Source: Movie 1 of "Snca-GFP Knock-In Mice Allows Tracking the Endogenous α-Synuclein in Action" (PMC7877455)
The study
The highlighted work presents a knock-in mouse with GFP fused to the C terminus of endogenous alpha-synuclein (aSyn), a presynaptic protein found in Lewy bodies in Parkinson's disease. The fusion protein is expressed under the native regulatory elements. The authors examine it in tissue and in cultured neurons, with and without preformed fibrils (PFFs), which are used to initiate aSyn aggregation.

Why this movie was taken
To follow the endogenous protein live after fibril exposure. Primary hippocampal neurons from heterozygous mice (Snca wt/GFP) received 2 μg/ml wild-type mouse PFFs at 10 days in vitro and were imaged 5 days later, every 15 min, at 37°C in 5% CO2. Green is aSyn-GFP; the added PFFs are not described as labelled. There is one panel, with a printed clock running from 0 to 1170 min. Arrows mark signal the authors call vesicular; open arrowheads mark signal they call serpentine-like or aggregated. Scale bar 10 μm.

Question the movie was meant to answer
How do the differently marked forms of aSyn-GFP behave over time in fibril-treated neurons, in position, shape and brightness?

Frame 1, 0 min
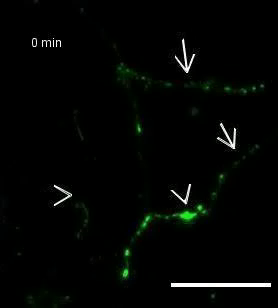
These hippocampal neurons make alpha-synuclein from its own gene, one allele of which carries GFP, so the signal reports roughly half of the cell's native protein if the two alleles are expressed equally. In healthy neurons aSyn exchanges between a soluble axonal pool and the curved membranes of synaptic vesicles, and it concentrates in presynaptic boutons. Fibrils taken up from the medium can template this endogenous protein into beta-sheet-rich aggregates; in hippocampal cultures given the same fibril dose, inclusions were abundant in axons by seven days, before any neuron loss (PMC5928584). At five days seeding is probably under way, and the movie tests whether vesicle-like and aggregate-like pools differ in mobility and stability.

At the start, aSyn-GFP is already unevenly partitioned within thin processes, probably axons. Along the processes marked vesicular, it sits in separate, submicron puncta, consistent with vesicle clusters at boutons or with moving carriers. In the lower process it is concentrated in a swelling about 1.6 μm long, the largest and brightest deposit and marked as aggregated, while a faint, curved, beaded strand nearby is marked serpentine-like. The swelling could be a seeded inclusion, but a large bouton or stalled cargo could look similar, since GFP reports where aSyn is, not how it is folded. A single frame cannot show mobility; persistence over hours will help separate these.

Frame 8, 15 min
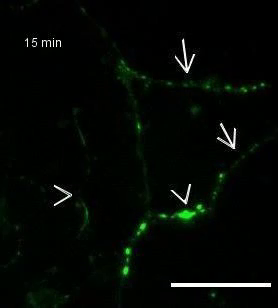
Alpha-synuclein is being rearranged locally around the bend of the lower process, while its largest deposit holds still. The pair of puncta at the bend has become one compact bright spot with a dimmer satellite, and it now sits about 0.7 μm farther from the swelling. A spot on the other limb, just over 2 µm away, has brightened where only faint beads lay before. Probably small vesicle packets merged, split or shuttled along the axon, but a 15 min gap is far longer than such trips take, so identities cannot be tracked.

The marked swelling keeps its place, shape and brightness, as a seeded inclusion would, though a stable bouton would too. Most puncta in the upper vesicular row also stay put, so vesicular signal is not uniformly mobile and is consistent with anchored boutons.

The serpentine strand now looks brighter and more continuous, but faint processes brightened across the field, so a focus or display change explains this as well as aSyn recruitment does.

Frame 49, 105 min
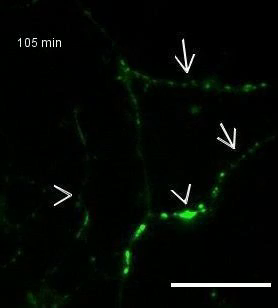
Over these 90 minutes the neuron keeps its largest alpha-synuclein deposit in place while smaller pools nearby are remodelled. The marked swelling stays within a few tenths of a micron and remains the brightest object, with only its outline changing slightly. That persistence fits a seeded inclusion, although it cannot rule out a large anchored bouton, and GFP could still be exchanging molecule by molecule without changing the total.

Farther along the same process, a bright deposit becomes compact, then stretches again into linked spots. Just beyond it, signal gradually fills the gap between two deposits as the lower one shrinks, probably because aSyn or its vesicles are shared between adjacent sites. The isolated punctum on the vertical process dims but persists, creeping a few tenths of a micron toward the upper junction, while a second, fainter punctum appears between it and that junction. This looks like slow cargo drift, not dispersal.

The marked serpentine strand stays in place, but its curve opens and its upper part dims. A second, fainter thread above it travels: it moves about 1.5 μm toward the marked strand by 60 min, returns by about 2 μm in the next 15 min step, then starts back. It probably slides within a neurite, though movement of the neurite could contribute.

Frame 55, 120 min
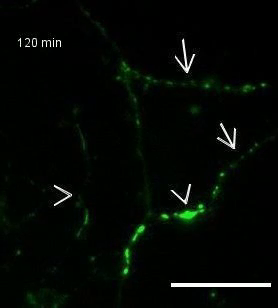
Over this single 15 min step, the neuron's smaller alpha-synuclein pools keep reshaping while the largest deposit holds. The marked swelling is unchanged in place, outline and brightness. Its neighbour at the bend goes from a short chain of spots to a rounded head with a thin, rod-like tail along the neurite. Just beyond, the bridging signal between the two lower deposits thins and breaks up, so that connection was short-lived. Such changes could come from vesicle packets spreading along the axon or from a soft, deformable cluster, and GFP alone cannot distinguish these.

In the serpentine process, the upper thread now lies about 1 µm closer to the lower one, leaving a faint punctum near its former far end, while the lower thread barely moves. The upper thread probably slid within the neurite, although aSyn redistribution or a focus shift would look similar. This weakens the earlier idea that neurite movement alone explains its changing shape.

The marked vesicular rows largely keep their spacing, as anchored boutons would.

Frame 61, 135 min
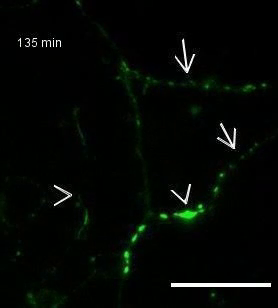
The neuron divides its smaller alpha-synuclein deposits into more discrete packets while the largest one stays put. At the bend, the rounded head and rod-like tail are now two compact spots. Just beyond, the upper deposit has shortened and the thread below it has reduced to a tiny punctum between two bright spots. On the other side of the swelling, by contrast, a close pair now reads as one spot. Splitting and joining within one step suggest loosely held material, probably vesicle clusters, although soft aggregates could also deform this way.

The marked swelling keeps its position and brightness, with only a slightly smoother taper at one end.

The upper serpentine thread has shifted back, by somewhat under 1 µm, toward the punctum at its far end, and is fainter, while the lower thread stays anchored. This repeats the excursion and return of the first hour, so the thread shuttles to and fro instead of sliding steadily. A flexible strand wavering in its neurite, or aSyn redistribution, could also give this, and focus could contribute to the dimming.

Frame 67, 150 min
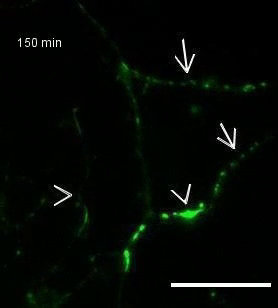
Alpha-synuclein rejoins the two lower deposits: where a tiny punctum lay between two bright spots, signal now forms one continuous, tapered rod about 2 µm long, with its ends almost unmoved. Because this bridge has broken and re-formed within half an hour, aSyn or its vesicles probably redistribute between two held sites. A rigid fibril repeatedly breaking and rejoining is less likely, although a flexible one tilting through focus could look similar. At the bend, the two packets elongate toward each other.

The marked swelling keeps its position and brightness, but its margins are less static than its core: one tip now reaches the neighbouring punctum, while the opposite taper has separated into a small spot. That suggests a stable core with exchangeable material at its edges.

The upper serpentine thread moves about 1 µm farther from the lower one, reaching its far-end punctum. A faint line now spans much of the gap, so both threads probably lie in one neurite, with the upper one moving back and forth along it.

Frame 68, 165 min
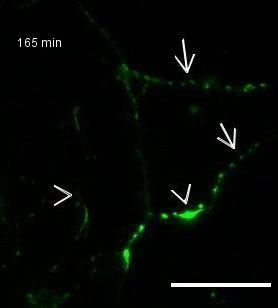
Alpha-synuclein gathers toward one end of the lower deposit: the even, tapered rod becomes a teardrop, with a broader head facing the bend and a narrow tail, over almost the same 2 µm. At the same time, the nearer of the two packets at the bend shrinks and dims, leaving a faint trail toward that head. Some aSyn or vesicles may have passed from packet to deposit, although 15 min sampling misses any transfer, and a thread folding or tilting within the axon could also widen the head. Either way, this deposit is deformable, unlike a rigid rod.

The marked swelling is essentially unchanged, including the small spot beside its taper, so its margins can also hold steady. In the adjacent vesicular row, a close pair now reads as one spot while the overall spacing persists.

The lower serpentine thread stays anchored. The line linking it to the upper thread has faded, but neighbouring faint processes dimmed too, so a focus change is likely and a shared neurite remains unproven.

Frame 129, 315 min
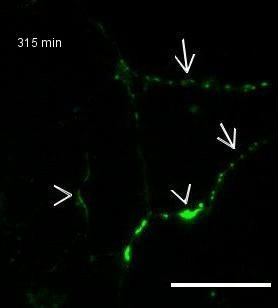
The neuron brings its two serpentine alpha-synuclein threads together. The upper one shifts about 3 µm toward the lower within the first 15 min, then moves more slowly and partly back before settling. The lower thread travels too, so calling it anchored was wrong: around 210–225 min a piece of its far tail stands apart, by 240 min its near end has advanced about 1.5 µm, and by 285 min its far end has followed by about 2 µm. The threads now lie about 1 µm apart, end to end along one fixed S-shaped path. Both stay thread-like and follow the same curve, so they are probably cohesive assemblies sliding within one neurite. The steady main processes rule out field drift.

At the bend, the two packets fuse into a rod that stretches, segments and shortens again. The deposit beyond it divides into two spots, then rejoins, which again favours deformable material.

The marked swelling holds its place. The small spot beside its taper has gone, perhaps absorbed, but its near-saturated core would hide any gain. The vesicular rows largely keep their spacing, though puncta nearest the swelling now resolve as pairs.

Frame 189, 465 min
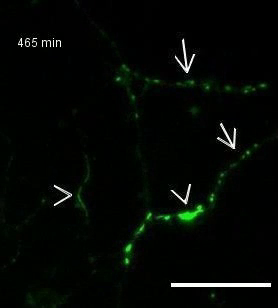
The neuron spreads its mobile alpha-synuclein toward the bend while its two serpentine threads meet and stay together. The rod below the bend first compacts, then sheds a smaller spot. By about 390 min it stretches into a thin chain reaching the bend, and by 435 min much of its signal sits there, where the vertical process joins. Several small packets probably moved or were drawn along the axon, since a single rigid fibril would not bead and redistribute this way. Next along, the lowest deposit splits into two spots that stay apart for over an hour, longer than its earlier separations.

The serpentine threads close most of their gap within the first 15 min and now form a nearly continuous S about 6 µm long. This could be end-to-end joining or mere abutment below optical resolution. Either way, they keep their curved shape while the bend remodels.

The marked swelling persists with its attached punctum. The upper vesicular row largely keeps its spacing, while a punctum in the lower row dims and spreads.

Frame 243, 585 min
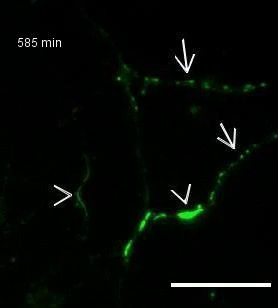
The neuron gathers its divided lower alpha-synuclein deposit back together, while its serpentine threads prove separable. The two lowest spots, apart for over an hour, become one rod by 525 min, with only a faint tail left where the lower spot sat. Above it, the material strung toward the bend compacts and then, in the last step, stretches until it nearly joins the spot at the bend. The deposit between the bend and the swelling loses its bright end and becomes a thin arc. Repeated reversals fit small packets or flexible strands moving within the axon better than progressive aggregate growth.

The serpentine threads part by about 1 µm around 525–540 min, then re-form the S by 570 min, each staying thread-like. That favours abutment over the stable end-to-end joining raised earlier.

The marked swelling persists, its attached punctum now blending into a smoother taper. Vesicular rows largely keep their spacing, but puncta brighten beside the upper junction and at the lower row's far end. On the vertical process, the isolated punctum moves about 0.7 µm toward the upper junction in one step, by 480 min, and then stays there, as a carrier that pauses for hours between short moves would.

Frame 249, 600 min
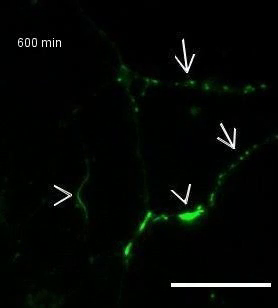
The neuron links the alpha-synuclein below the bend into one strand. The spot at the bend and the piece beneath it, nearly touching before, now form a continuous, thin rod about 2 µm long. The lowest deposit shortens slightly into a teardrop with its broad end away from the bend. Between bend and swelling, the arc resolves into a faint streak and a small spot at the end nearer the swelling. Vesicle packets or flexible strands probably slid together within the axon, but a thread turning into the focal plane could also look continuous, so joining is not proof of fibril growth.

The marked swelling stays in place, and its taper now looks forked as the attached punctum stands out again, so that punctum had not been absorbed.

The serpentine threads keep their re-formed S, with only the far upper end a little shorter or dimmer. In the upper vesicular row, a short streak condenses into a spot while overall spacing holds, consistent with local vesicle regrouping around anchored sites.

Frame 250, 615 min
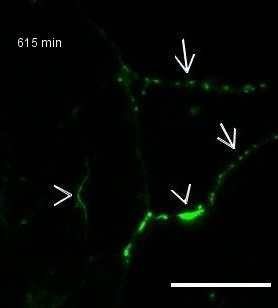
The strand of alpha-synuclein below the bend loosens within one 15 min step: the continuous rod now shows a round spot at the bend and a shorter rod beneath it, joined only by a thin, dim neck. The link formed by 600 min was therefore short-lived, which fits vesicle packets or flexible strands sliding against each other better than stable fibril growth, although a strand tilting out of focus could also thin the neck. In the lowest deposit, signal gathers into a rounder head at the end away from the bend, leaving a narrower, dimmer tail toward it. Between bend and swelling, the separate streak and spot become one short, comma-shaped piece, so joining and separating occur at the same time within a few microns of axon.

The marked swelling and its forked taper hold, with the attached punctum still distinct. The serpentine threads keep their S, and the vesicular rows keep their spacing, so the remodelling stays local to the smaller deposits.

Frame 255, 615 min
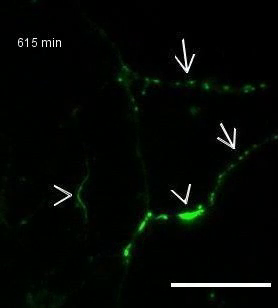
The neuron has had no time to change here: the clock still reads 615 min, so this is the same sampled moment and not a new observation. The aSyn-GFP deposits below the bend, the swelling with its forked taper, the serpentine S and the vesicular rows all match the previous view. That match cannot count as further evidence that the swelling is stable or that remodelling has paused.

The repeat does show how little weight the faintest signal can bear. Beside the upper junction some signal weakens slightly with no time elapsed, while faint signal elsewhere rises by as little, probably through video compression, so changes that small should not be read as aSyn loss or arrival. The larger rearrangements of the bright deposits in earlier steps well exceed this variation. Whether the thin neck below the bend breaks or re-forms depends on the next 15 min sample.

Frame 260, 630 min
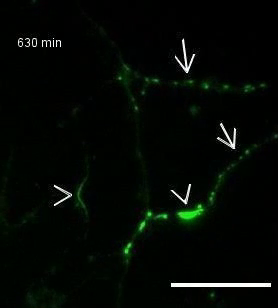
Alpha-synuclein below the bend condenses into more compact packets. The rod shortens toward its middle, leaving only a faint link to the spot at the bend, so the neck has not re-formed. In the lowest deposit, the narrow tail gathers into a second spot almost touching the head. Between bend and swelling, by contrast, the comma extends a thin arm toward the bend while keeping a bright end nearer the swelling. Opposite changes within a few microns are hard to explain by a uniform focus shift. They fit vesicle packets or flexible strands rearranging locally in the axon, although tilting of individual strands remains possible.

The marked swelling keeps its place and forked taper. In the adjoining vesicular row, the streak nearest it resolves into two puncta, and farther out one punctum brightens as its neighbours dim, probably through short-range vesicle regrouping. The serpentine threads keep their S, with only a slight shift at the lower end.

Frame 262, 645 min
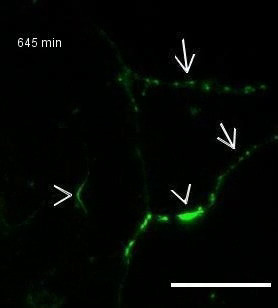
The neuron reconnects its alpha-synuclein below the bend: the spot there and the rod beneath it, barely linked before, now form a beaded chain about 1.5 µm long. A similar link formed by 600 min and loosened by 615 min, so this contact is reversible. The chain has visible beads, which favours neighbouring packets regrouping in the axon over a single growing fibril, although a flexible strand of uneven thickness could look similar. The lowest deposit stretches slightly toward the bend, while the comma near the swelling retracts its thin arm into a compact, lobed piece. Lengthening and shortening again occur side by side.

The marked swelling keeps its forked taper, and the upper vesicular row keeps its spacing. Nearest the swelling, the punctum pair blurs toward one spot.

The serpentine assembly keeps its curve but draws in: its faint outer ends dim, and its clearly visible length falls from about 4 to 3.5 µm, while its middle brightens by about a fifth. Other faint processes dim, so focus may explain part of the loss at the ends, but it does not explain the gain in the middle. The two threads may be starting to overlap.

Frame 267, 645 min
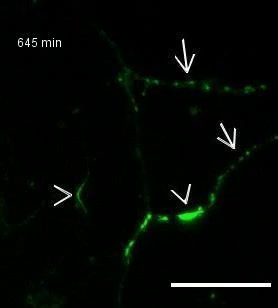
The neuron is seen at the same sampled moment: the clock still reads 645 min, so no biological time has passed. The beaded aSyn chain below the bend, the lobed piece beside the swelling, the swelling itself and both vesicular rows are unchanged, but this adds no evidence that any of them is stable.

The repeat does bear on how the fainter pools are read. In the lower vesicular row, the dim signal between puncta weakens slightly, making the puncta look more separate, and the faint outer end of the upper serpentine thread also fades. With no time elapsed, neither can be vesicles separating or aSyn leaving during this view; video compression is the likely cause. These shifts are small beside the change from the previous sample, so compression explains little of the dimming at the serpentine ends, which was already there when the clock first reached 645 min. The chain's beads survive this variation, so its segmented form is more trustworthy, although what the beads are made of remains unresolved.

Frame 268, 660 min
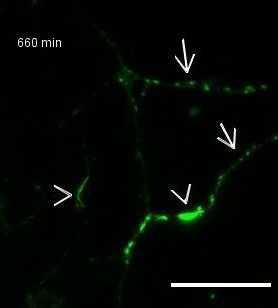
The neuron separates the alpha-synuclein it had just linked below the bend: the beaded chain now shows a dimmer spot at the bend and a brighter rod slightly farther along, with a thin neck between them. This link has now loosened twice within 15 min of forming, supporting reversible contact between packets or flexible strands. The lowest deposit draws into two rounder spots, and a small punctum stands out in what was its faint tail, perhaps a packet shed away from the bend. The lobed piece near the swelling stretches back into an arc toward the bend.

In the serpentine assembly, the upper limb becomes straighter and sharper while the lower limb shortens by about 0.5 µm, leaving a hook rather than an S. The upper end advances by about as much as the lower end retreats, and the length stays near 3.5 μm. That suggests a flexible strand sliding along its neurite, with tilt through focus a weaker alternative, more than overall aSyn loss.

The swelling keeps its place and forked taper, and the upper vesicular row keeps its spacing.

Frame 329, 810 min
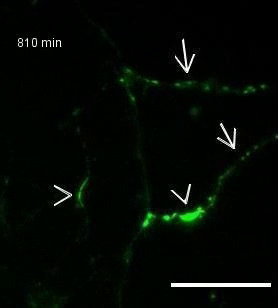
The neuron empties its lowest alpha-synuclein site and gathers the material at the bend. The deposit first draws out into a tapered rod. From about 735 min its bright part advances at roughly 2 μm per hour; the rod ahead of it reaches the bend by about 765 min, and by 810 min the bend holds a brighter, tight cluster while only a faint smear marks the old site, about 4 µm away. The intermediate positions argue for transport or pulling along the axon rather than dissolution in place. That net pace is far below fast axonal transport, as if the cargo were tethered or repeatedly paused, though 15 min sampling could hide brief runs. This corrects my earlier view that the lower deposit was a held site.

Between bend and swelling, the arc compacts, then separates into a spot and a short streak reaching toward the swelling, which keeps its place and forked taper. On the vertical process, the drifting punctum meets the one nearer the junction by about 705 min, and one brighter punctum remains.

The serpentine hook keeps its place and curve but brightens by about half by 735–750 min while the upper vesicular row does not, so aSyn becomes concentrated there, perhaps because the two threads now overlap. The upper vesicular row largely keeps its spacing.

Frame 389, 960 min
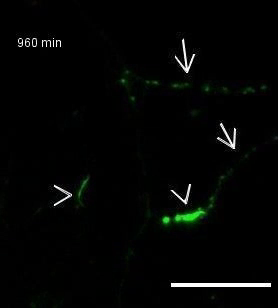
The neuron consolidates its mobile alpha-synuclein beside the persistent swelling. The bend cluster first compacts into one round spot, and by 885 min it extends a tail toward the swelling. By 900 min it has nearly vacated the bend, and a bright spot sits just over 1 µm closer to the swelling. The piece ahead of it also advances, and by 960 min it touches the swelling and forms a lobed end.

This slow advance, then a brief shift, continues the same net movement from the lowest site and suggests pulling or paused transport. It revises my emphasis on reversible shuffling, since a net drift toward the swelling now runs beneath it. The inclusion may be growing by capturing smaller assemblies, but contact below optical resolution is not proof of fusion, and earlier contacts broke.

The serpentine hook stays thread-like and in place. The vesicular rows dim but broadly keep their spacing. Most of this fall comes within about 30 min after 810 min and is shared by every structure, including the swelling and material outside the processes, so a focus or display change is likelier than gradual bleaching or selective aSyn loss.

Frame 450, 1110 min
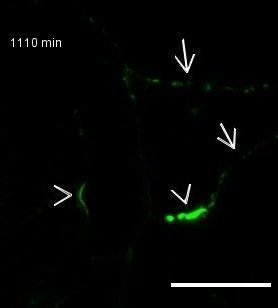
The neuron's alpha-synuclein swelling persists while smaller assemblies remain in reversible contact with it. The lobe that had reached it pulls away by about 1005–1020 min and touches again by 1050 min. The trailing spot becomes a short rod and ends about 0.4 µm closer, still separate. The net approach therefore continues slowly, but my suggestion of growth by capture is weakened: the assemblies may simply be stacking beside a larger obstruction in the axon.

The serpentine thread, roughly 3 µm long throughout, first shifts up by under 1 µm, holds, then slides back about 1.5 µm between 1080 and 1110 min. It ends as a shallow arc whose bend lies where the earlier hook bent. That suggests a cohesive, flexible strand moving along a curved neurite and taking its shape from that path.

The upper vesicular row keeps its spacing, while puncta in the lower row fade as the vertical process becomes clearer, pointing to focus or local redistribution rather than bleaching alone.

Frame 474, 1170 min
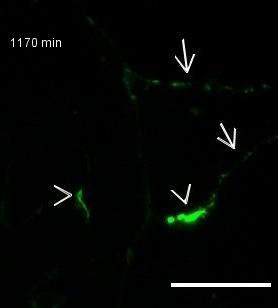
The neuron's serpentine alpha-synuclein strand appears to fold on itself while the large swelling persists. The arc barely changes until 1125 min. By 1140 min its upper limb has become a bright, loop-like head, which narrows by 1170 min, as the upper end draws in by about 0.7 µm and the lower tip ends about 0.4 µm farther along. The loop suggests the strand doubled back, perhaps buckling as it slid within the neurite, although a tilt through focus could look similar. Its brightness is weaker evidence, because the whole field brightens in that step. The neurite's path therefore does not alone set its shape, as I suggested.

The lobe stays against the swelling, and the trailing spot stays rounded and separate, so their approach has paused without visible capture. The upper vesicular row keeps its spacing, and puncta in the lower row partly reappear, which argues against irreversible bleaching.

Over 19.5 h, aSyn behaves as a persistent bright swelling, flexible mobile strands, smaller deformable deposits and mostly anchored vesicular rows. Whether these differ in aggregation state needs a conformational marker or FRAP.

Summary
These neurons make alpha-synuclein from its native gene, one allele carrying GFP. The protein normally exchanges between axoplasm and synaptic vesicles. Known from other work, internalised fibrils can template it into aggregates, abundant in axons by seven days at this dose (PMC5928584). Over 19.5 h, the neuron kept one very bright aSyn-GFP swelling in place while remodelling deposits around it. Until about 700 min, deposits below the bend repeatedly joined and separated; one link formed at 600 min, loosened by 615, re-formed at 645 and loosened by 660. From about 735 min the lowest deposit advanced to the bend at roughly 2 µm per hour, and by 900 min the bend's bright material had shifted toward the swelling. A lobe touched the swelling by 960, parted, and touched again from 1050 min, leaving only faint signal at the earlier sites. This probably reflects slow or paused transport toward an obstruction. Two serpentine threads slid along one S-shaped path, met by about 330 min, parted briefly and rejoined; by 660 min they read as one shorter strand, which then brightened. Vesicular rows mostly kept their positions.

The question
The movie answers partly. Vesicular aSyn-GFP stays mostly as puncta at repeated sites; the most persistent ones in the upper row stay within about 0.3 µm of their usual position throughout, while others split, merge and vary in brightness. The lower row fades late, but the whole field dims abruptly after 810 min, so focus or display explains much of this. The marked swelling persists as the brightest object. Its outline joins a neighbouring punctum by about 150 min and later gains a lobe; near-saturation prevents judging growth of its core. Serpentine aSyn stays thread-like but slides, bends, shortens and finally seems to fold (150, 660, 1140 min). So aggregate-like forms are long-lived without being uniformly immobile. Persistence alone is weak evidence for fibrils: in mouse cortex not given fibrils, the brightest aSyn-GFP terminals also held mostly immobile protein (PMC2868057). One field, with no untreated comparison or conformational marker, cannot show which pools are fibrillar or caused by PFFs.

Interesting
1. Smaller deposits converged on the swelling. It could capture seeds or block axonal traffic. The net movement is clear; its cause is not. Image every few seconds with microtubule and lysosome markers, then use photoconvertible aSyn to test incorporation.

2. The serpentine assembly shortened from 5–6 µm at 600 min to about 3.5 µm by 660 min, and by 735 min its peak brightness had roughly doubled while an isolated reference spot barely changed. Two threads sliding alongside each other would do this; compaction, tilt or partial loss of the fainter thread remain possible. The loop-like head at 1140 min is a separate, later event that barely changed its length and suggests folding. Confidence is moderate for the shape changes, low for the mechanisms. Volumetric super-resolution imaging, then correlative electron microscopy, could decide.

3. A punctum on the vertical process drifted about 2.5 µm toward the upper junction in hours-long pauses and short steps (by 150–180, 480 and 690 min). By 705 min it met a second punctum that had appeared near the junction by about 90 min, and one punctum remained there. This could be tethered cargo or a mobile vesicle cluster joining a bouton; confidence is moderate for the track, low for the cause. Photoactivating single puncta and imaging a synaptic-vesicle marker would test identity.

